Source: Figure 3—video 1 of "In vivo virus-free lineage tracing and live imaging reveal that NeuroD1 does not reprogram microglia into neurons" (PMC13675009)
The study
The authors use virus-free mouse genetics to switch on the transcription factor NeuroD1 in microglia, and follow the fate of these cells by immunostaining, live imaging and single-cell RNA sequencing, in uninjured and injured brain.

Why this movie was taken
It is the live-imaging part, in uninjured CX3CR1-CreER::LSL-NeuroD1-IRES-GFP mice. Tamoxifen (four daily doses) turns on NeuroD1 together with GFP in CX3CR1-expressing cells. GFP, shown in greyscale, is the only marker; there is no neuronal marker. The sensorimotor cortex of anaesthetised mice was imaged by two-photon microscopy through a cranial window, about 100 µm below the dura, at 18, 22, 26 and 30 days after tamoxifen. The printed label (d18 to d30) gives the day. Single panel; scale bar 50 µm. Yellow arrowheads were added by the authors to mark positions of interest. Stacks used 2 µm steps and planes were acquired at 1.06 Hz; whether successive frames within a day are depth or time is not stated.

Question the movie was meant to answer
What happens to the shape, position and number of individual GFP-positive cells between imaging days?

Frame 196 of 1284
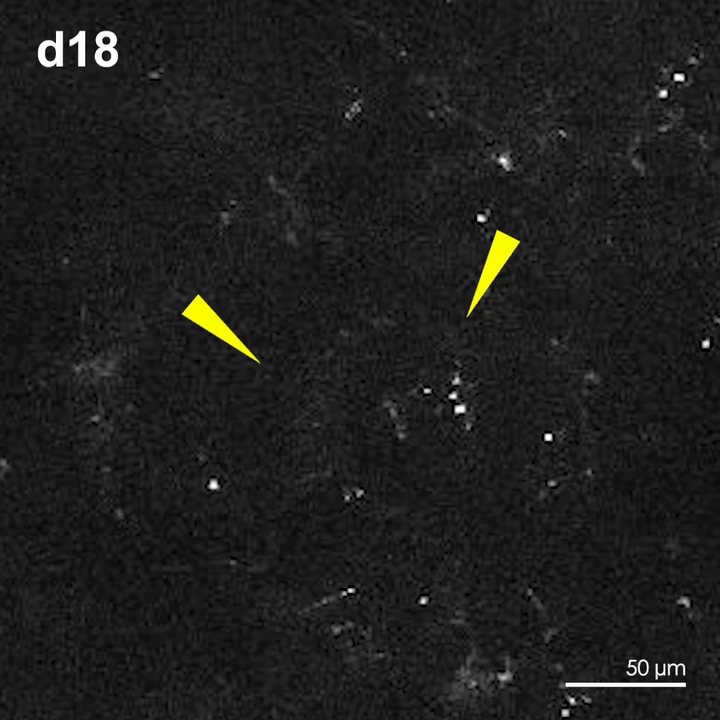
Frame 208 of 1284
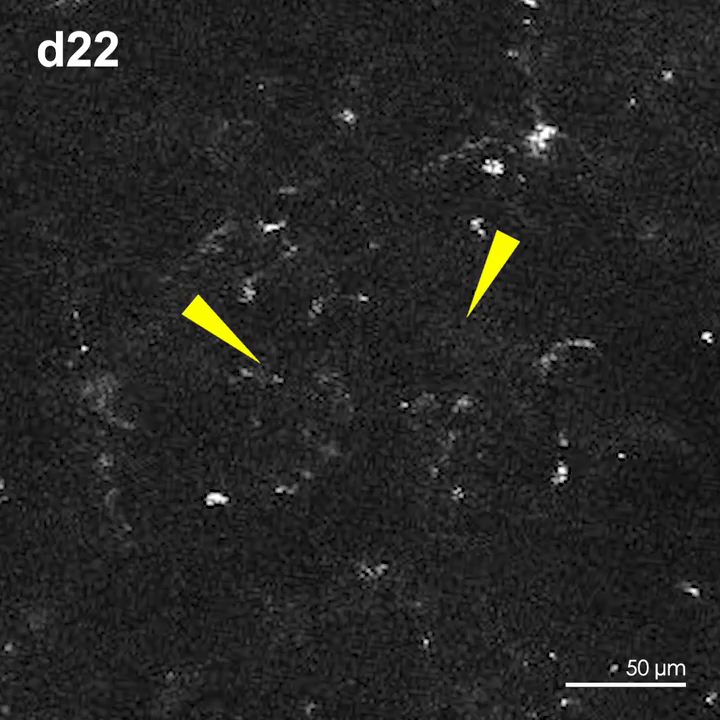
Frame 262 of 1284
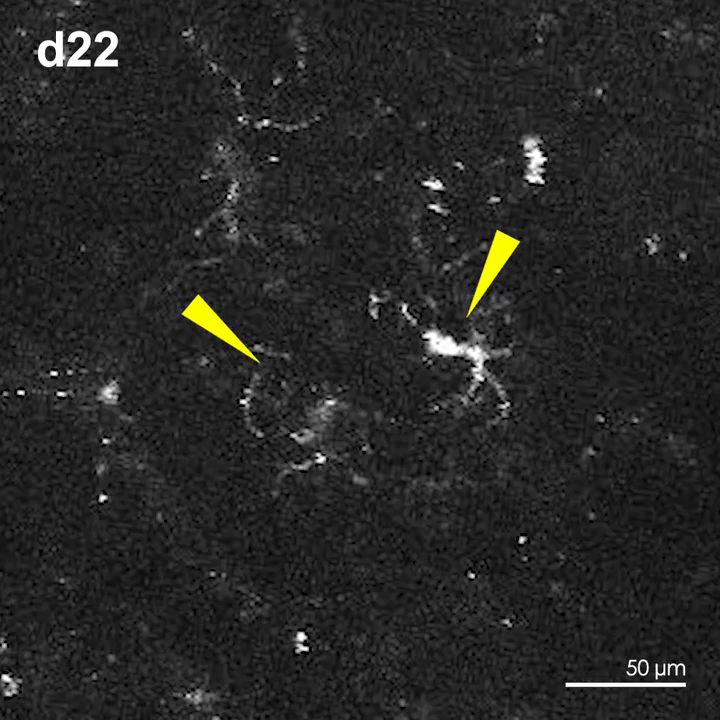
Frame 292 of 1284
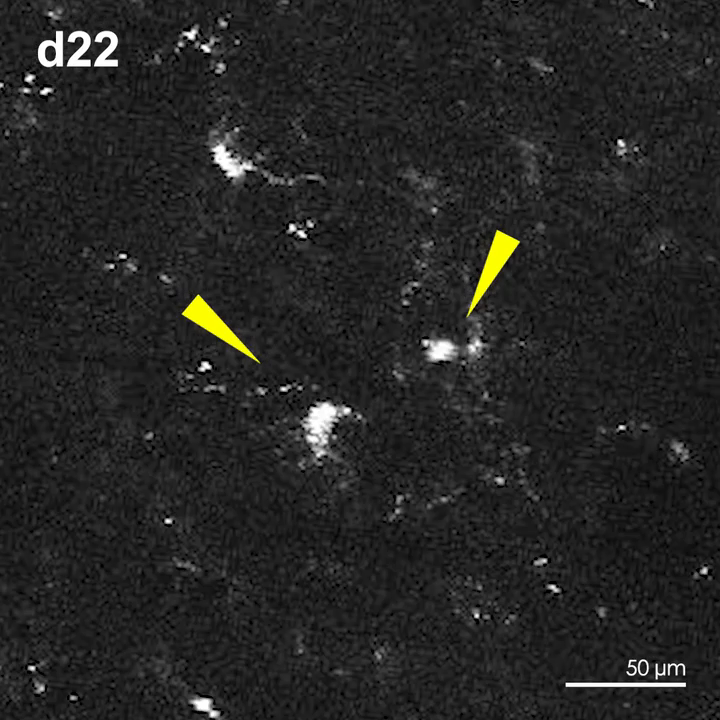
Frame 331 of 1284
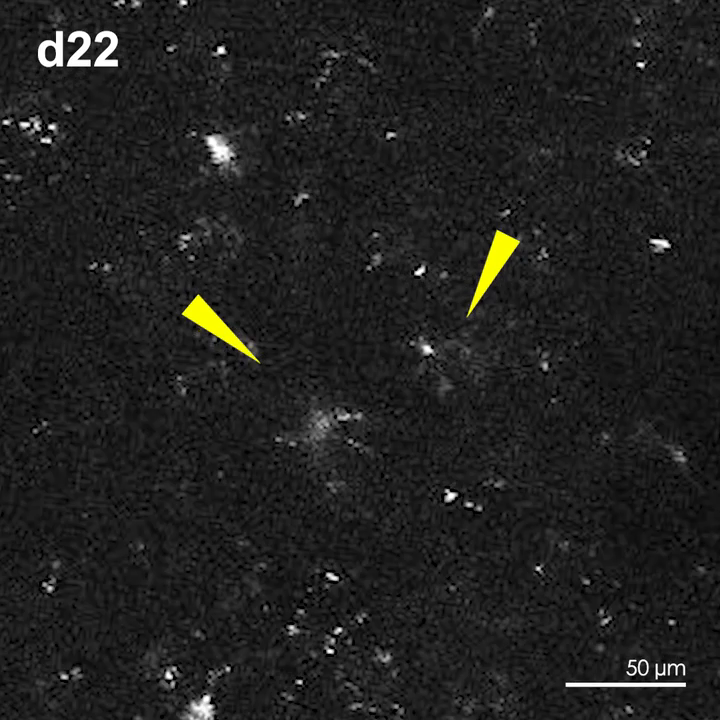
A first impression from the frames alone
One unmarked GFP-positive soma shifts the same way at every session, as if slowly migrating past stationary neighbours. Seen: the upper-left soma lies progressively farther down the field on d18 (frame 77), d22 (292-331), d24 (382-392) and d30 (532). The total is roughly 30 µm laterally, while the two marked somata stay within a few µm. Its depth order also changes: it comes after the marked pair on d22 but before it on d24 and d30 (about 25 µm, then at least 15 µm more). On d24 it carries a thick descending branch tipped with a bright bulb, pointing the way the soma later lies. The notes recorded the depth change but not the consistent lateral trend. Inference: a trend in one direction fits one cell moving with a leading process better than random replacement. Microglia migrating through adult cortex is known but uncommon. Whether NeuroD1 promotes it cannot be told here.

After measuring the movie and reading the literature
One labelled microglia may have moved between sessions
In one mouse, one of seven followed bright cells, in a brain area where microglia were labelled, lies about 25 µm to the side and at least 45 µm away in depth after 12 days; it may have crawled there, as a small share of normal microglia do, but replacement by another cell cannot be excluded.

What could not be shown comes first. No one watched this cell between sessions, so sameness across days is inference, and the local test for still tissue was inconclusive.

Microglia in adult cortex usually hold their cell bodies in place. In mouse 1, one of seven followed cell bodies, unmarked in the upper left, does not. After correcting the d18 stack, which runs in reverse, it shifts down the field and away in depth relative to the left marked cell: about 25 µm sideways and at least 49 µm in depth by d30, where the stack cuts it. The first step, d18 to d22, is about 5 µm and probably tissue shift, because nearby spots go with the cell then. Any real movement is therefore between d22 and d30, not 'at every session'.

Three neighbours end within 7.5 µm of their start, although single steps reach 12 µm. Two others do not stay: an object at the right edge changes depth by 24 µm in one step, and the right-upper cell shifts and then fades to a remnant. A simple tilt is ruled out, since the right and bottom cells would have shifted far more. A local warp is not. Spots near the cell favour still tissue for d18-d30 (12 of 49 against 5 of 29), favour neither for d22-d24 and d24-d30, and slightly favour tissue moving with the cell for d22-d30 (7 of 48 against 12 of 100). Whole-field spots for d22-d30 favour still tissue.

No stack shows a soma at both old and new sites, within the depths covered. A d22 branch ends where the d24 soma lies, but other branches point elsewhere. I put one moving cell at 55%, replacement by another cell at 28%, local warp at 14%.

In mouse 2 the arrowed cell may fail to follow an 18.5 µm shift of fixed spots, but spots at its own depth do not show that shift. It is only a hint.

The paper's text does not mention soma movement. Its checklist, read in full, is silent, and no figure could be opened. The nearest opened paper, PMC10629543, finds 5.5% of normal microglia moving within a day, by 24 µm on average and up to 60 µm. What is left is a probable single example in a NeuroD1-expressing cell. Whether NeuroD1 matters is untested. The useful caution is that a cell shifting in depth may leave a stack and look lost.

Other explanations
Replacement (old cell lost, another enters or turns GFP on), ~28%. For: paper reports GFP+ loss; right-upper cell falls to a remnant, a lower-left cell appears on d24. Against: matching direction twice, no stack with both or neither soma. Not excluded.
Local tissue warp, tilt or registration error, ~14%. For: d18-d22 and d22-d30 local spots fit the carried shift at least as well as rest; edge object -18.4 µm depth net. Against: simple tilt of ~24 planes over 118 µm would move the right soma ~6 planes and the bottom cell over 20, seen ~1; d18-d30 local spots favour rest; whole-field d22-d30 match.
Division with loss of one daughter, ~3%: no doublet seen, gaps too long to exclude.
Stack reversal: real on d18, corrected; cannot explain d22-d30, which share one order.

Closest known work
Nearest: PMC10629543 (opened): adult mouse cortex, 15/272 microglia (5.5%) mobile over 24 h, mean 24 µm, some 40-60 µm; movement threshold 7.46 µm per 12 h. Same: isolated mobile microglia among still ones, distances sufficient. Differs: no NeuroD1, 12-h sampling that secures identity. Left as new: only one likely example in a NeuroD1-expressing cell.
PMC8341987 (opened): most within ~10 µm over 14 days, some 20-30 or >30 µm.
PMC5263237 (opened): turnover and post-division dispersal; supports rivals.
PMC8981817 (opened): NeuroD1 in vitro; passages read say nothing on movement.
PMC13365027 (abstract only): mobile microglia in aged slices.

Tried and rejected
My first version said neighbours stay within about 5 µm; a check shows single steps to 12 µm, and an edge object and right-upper cell that shift more, so it was narrowed and the probability lowered. I had also called the upper-left spot match (10 vs 6) support; the stricter local test does not confirm it for d22-d30. Block correlation was unreliable. Checks gave no output. Adjacent-session spot matches in mouse 1 only just exceed the shuffled maximum (13 vs 12, 14 vs 13, 12 vs 11) and are not used. Mouse 2 soma lists too fragmented to count moving cells.

